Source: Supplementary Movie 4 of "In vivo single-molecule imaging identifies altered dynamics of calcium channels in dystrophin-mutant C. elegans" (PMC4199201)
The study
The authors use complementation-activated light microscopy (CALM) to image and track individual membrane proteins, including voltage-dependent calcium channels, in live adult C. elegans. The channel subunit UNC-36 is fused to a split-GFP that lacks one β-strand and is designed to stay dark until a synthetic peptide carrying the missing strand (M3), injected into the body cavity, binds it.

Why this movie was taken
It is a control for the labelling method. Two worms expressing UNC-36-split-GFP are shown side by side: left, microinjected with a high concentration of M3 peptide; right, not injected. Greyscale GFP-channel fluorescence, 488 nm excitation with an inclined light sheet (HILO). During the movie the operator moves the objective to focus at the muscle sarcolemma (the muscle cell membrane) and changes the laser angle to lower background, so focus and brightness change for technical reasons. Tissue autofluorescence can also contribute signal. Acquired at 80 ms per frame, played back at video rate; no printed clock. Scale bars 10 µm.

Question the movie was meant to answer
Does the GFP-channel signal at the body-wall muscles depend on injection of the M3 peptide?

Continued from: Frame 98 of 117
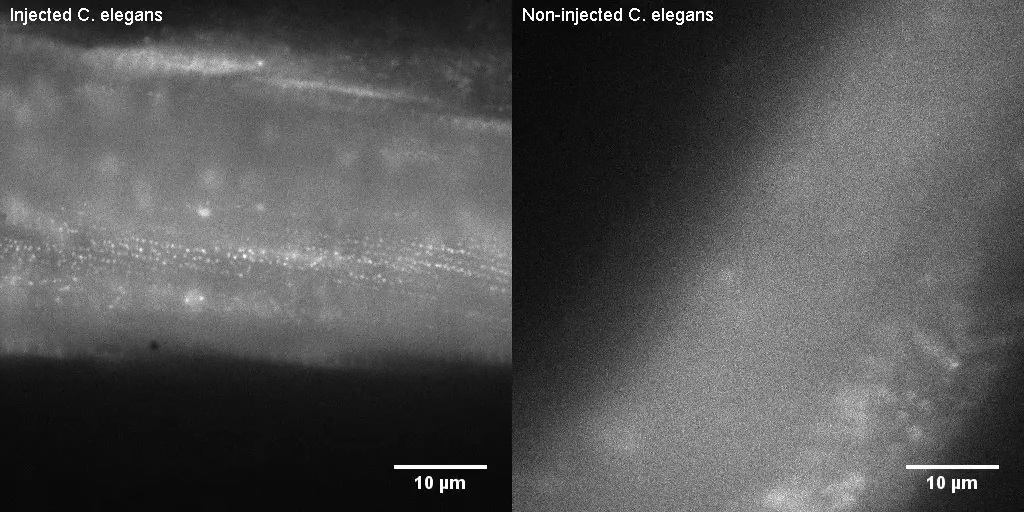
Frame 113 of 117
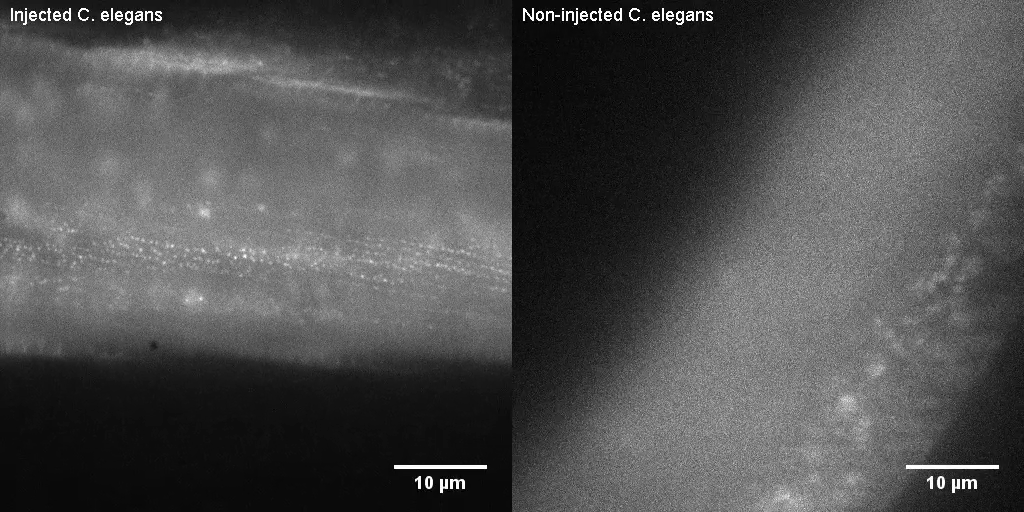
The injected worm's probable UNC-36 clusters stay anchored. Over about 1.2 s the dots keep their places to within about 0.05 µm, as expected if channels completed by M3 are held at dense bodies, and the unchanged spacing gives no sign that the muscle contracts. The dots lose about a tenth of their contrast while the surrounding haze dims by about 4%, which could be GFP bleaching or a small focus change. Stability alone does not identify the protein, since fixed cuticle would also hold still.

In the non-injected worm, the short streak persists for roughly half a second, then fades as granules return in the same places, and in the reverse order, in which they blurred away earlier. The focal plane is therefore moving back over the same granules rather than entering another layer, and the organelles themselves stay put. They still look like autofluorescent gut or hypodermal granules, irregularly spaced unlike the injected worm's rows. The difference in pattern, more than brightness, continues to favour M3-dependent labelling, but the control's sarcolemma has still not been clearly identified in focus.

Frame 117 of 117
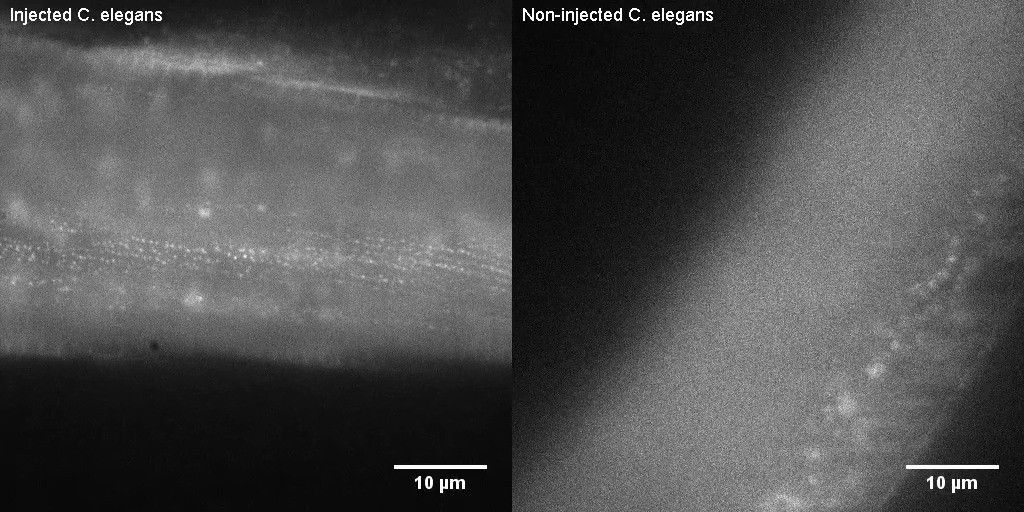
The injected worm's probable UNC-36 clusters stay anchored to the end: over about 0.3 s the dots keep their places in several parallel rows, which still fits M3-completed channels held at or near dense bodies.

In the non-injected worm, focus continues back over autofluorescent granules near the flank. Several tighten into the same short curved chain that was sharp around frames 63–67, in the same positions, while softer neighbours fade, so a change in depth explains this better than vesicle movement. In focus, some are small and only about 1 µm apart, so single granules can resemble single dots. What separates the worms is arrangement: one irregular chain among scattered granules, against many regular rows. Faint crosswise bands beside the chain, perhaps annuli, suggest focus near the surface there. Focus has now crossed this granular region in both directions without revealing dotted rows, although muscle need not lie there.

The movie therefore supports M3-dependent labelling at muscle but does not prove it, because the control's sarcolemma was never clearly identified in focus and peptide-independent granules contribute signal.

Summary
In C. elegans body-wall muscle, calcium channels admit calcium when the sarcolemma depolarises, driving contraction. UNC-36, an α2δ-type subunit, carries a split-GFP designed to stay dark until M3 completes it. From 0 to about 4.6 s (frames 1–59), the injected worm was viewed mainly at its cuticle, with annuli about 1.7 µm apart and dark surface patches but no channel pattern. Loose rows of dots appeared by 6.6 s (frame 83), just after the annuli passed through focus, were sharp by 7.0 s (89) and held their places to 9.3 s (117). They are probably M3-completed UNC-36 at or near dense bodies, which link the contractile lattice to the sarcolemma. The pore-forming channel EGL-19 is also found there (PMC2788698), which would admit calcium beside the contractile filaments. The non-injected worm showed probable alae at 3.9 s (50), then autofluorescent granules, probably in gut or hypodermis, from 4.6 s; focus later moved past them and returned. Most changes reflect focus, laser angle or display scaling; neither worm visibly contracted, and no peptide binding was caught in progress.

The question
Partly. Signal in regular rows, probably at muscle, was seen only with M3: the injected worm's rows are loose in frame 83, clear by frame 89 and persist to 117. Similar dot arrays for labelled UNC-36 appear in the study's other movies. The non-injected worm formed no such array; its granules made one irregular chain, in focus around frames 63–67 and again by 117. The contrast lies in pattern rather than brightness, because diffuse glow and granules appear without peptide. This supports M3-dependent labelling, but the control's sarcolemma was never identified in focus, focus, illumination and display were not matched, and only one worm per condition is shown. Dim signal without M3 therefore cannot be excluded.

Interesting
First, neighbouring dots sit about 0.8 µm apart, in rows a few degrees oblique to the body. UNC-36 may cluster at dense bodies; I am moderately confident. The rows outnumber the three adult alae (PMC13395344), but dense-body gaps are reported as 1.0–1.5 µm (PMC12703992), the densest rows fill only a strip 3–6 µm wide, and the dots sit at roughly half the annulus spacing. Co-imaging a dense-body marker such as α-actinin (ATN-1), and injecting M3 into worms lacking the split-GFP, would test this.

Second, the dots kept their places to within about 0.1 µm for 2.2 s (frames 89–117), suggesting anchored channel clusters, while losing about a fifth of their contrast, perhaps by bleaching or slight defocus. Confidence is low to moderate: exchange of single channels within clusters would go unseen, and fixed cuticle would also hold still. Sparse M3 labelling with single-molecule tracking, or photobleaching recovery, could measure exchange.

Third, the injected worm's smaller dark patches turned bright in place by frame 83 while the largest faded, suggesting surface relief or refractile bodies rather than simple masks. I am fairly sure they are shallow, but not what they are. Focus stacks with transmitted light and a cuticle-collagen marker, in injected and non-injected worms, could identify them.

